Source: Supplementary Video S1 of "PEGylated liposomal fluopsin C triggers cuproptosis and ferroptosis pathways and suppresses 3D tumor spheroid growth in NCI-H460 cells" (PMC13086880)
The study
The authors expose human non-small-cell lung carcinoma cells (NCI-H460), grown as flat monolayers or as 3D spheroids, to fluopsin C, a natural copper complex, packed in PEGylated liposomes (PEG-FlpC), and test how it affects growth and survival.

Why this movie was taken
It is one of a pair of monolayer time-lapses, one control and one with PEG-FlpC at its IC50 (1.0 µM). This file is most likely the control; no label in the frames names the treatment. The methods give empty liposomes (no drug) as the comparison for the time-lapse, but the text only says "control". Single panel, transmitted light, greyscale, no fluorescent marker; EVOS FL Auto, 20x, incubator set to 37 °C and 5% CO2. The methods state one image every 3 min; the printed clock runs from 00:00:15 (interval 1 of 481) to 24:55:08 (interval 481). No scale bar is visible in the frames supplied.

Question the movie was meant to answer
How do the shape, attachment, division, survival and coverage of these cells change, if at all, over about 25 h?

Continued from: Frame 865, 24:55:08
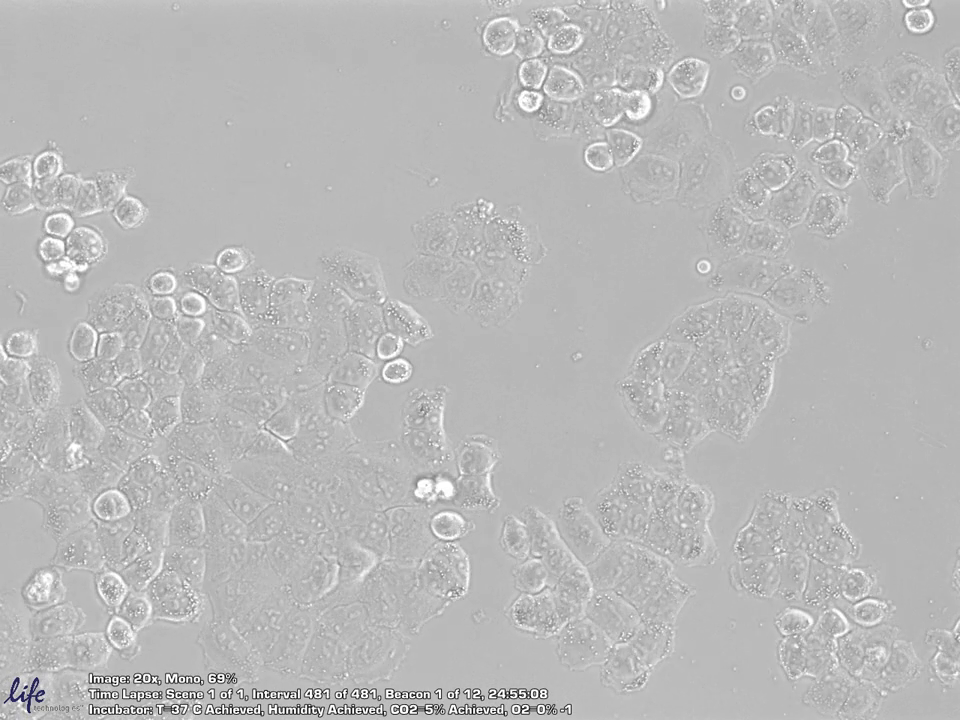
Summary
These carcinoma cells grow by a repeating cycle: a flat cell tightens its cortex and loosens its adhesions, rounds up, divides, and its daughters re-adhere. Cleavage takes minutes (lower-right cell, 03:21–03:30), whereas re-spreading usually takes one to several hours. At the start, sparse islands sat beside many round cells, some later shown to be mitotic. Divisions were visible from about 00:44, ran through most islands by 09:29, and came in local bursts around 10:22–11:12, 12:21–13:29, 16:23–17:39 and 20:34. Cells inside sheets divided too, and their daughters settled back among their neighbours, probably through retained junctions. One cell could be followed from birth (01:45) to its own division (24:24), a cycle of about 22.5 hours. The left-hand and large lower islands touched by about 09:30 and formed one broad sheet by the end. Death was uncommon. A chain cell stayed a sphere for over 21 hours without dividing, then burst at about 21:40; a spread edge cell rounded, blebbed and fragmented between about 22:55 and 23:30. Both were probably apoptotic. A third cell blebbed for four hours but became one compact body by 04:33 and stayed whole, so its fate is uncertain.

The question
This movie answers the question largely for this culture: cells change shape reversibly, stay mostly attached, divide throughout and rarely visibly die. They cover about 35% of the field at the start and about 57% at the end. The start and end frames show the gain; 13:29:58 shows widespread division; 22:04:43 and 24:55:08 show death-like collapse. The companion film, also unlabelled, is very different: its coverage rises only from about 36% to a peak near 42%, some round pairs appear early, and from about 9 hours on its cells round up and shrink across the field. The contrast strongly supports this film being the control. Without markers, apoptosis is inferred from shape. One field per condition gives no reliable rate. The incubator's status switches between achieved and adjusting throughout, so early behaviour is not specially affected.

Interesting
First, neighbours divided in near-synchronous groups, including three four-to-eight bursts (by 11:12, 17:39 and 20:34). Inherited cycle timing is likely, since sisters and cousins keep correlated cycle lengths in other cancer cells [PMC7018508], but shared conditions are possible. I am confident of the clustering, less of the cause. Lineage tracking with a FUCCI reporter, comparing sisters with unrelated neighbours, would separate them.

Second, daughters often drew together before flattening (12:40–14:45), and some interior daughters flattened within about an hour, sooner than many at rims. In other cells, β1 integrins strengthen cell-cell adhesion during mitosis while grip on the matrix weakens [PMC10104879], so junctions may guide re-spreading. My confidence is moderate. Measuring spreading times while imaging E-cadherin and paxillin, with and without E-cadherin blocking, would test this.

Third, one edge showed linked abnormalities. A sphere cleaved into three bodies (02:13–02:28), which came to share one outline by about 06:07 and later spread as one large cell. Its neighbour took over two hours to divide (by 05:15); one daughter probably died near 23:08 and the other stayed small and round. A tripolar spindle with failed cytokinesis, and damage from a slow mitosis, could explain these. My confidence is good for the shapes, low for the causes. Labelled histone H2B, centrosomes, a membrane marker and a caspase-3/7 reporter would tell.

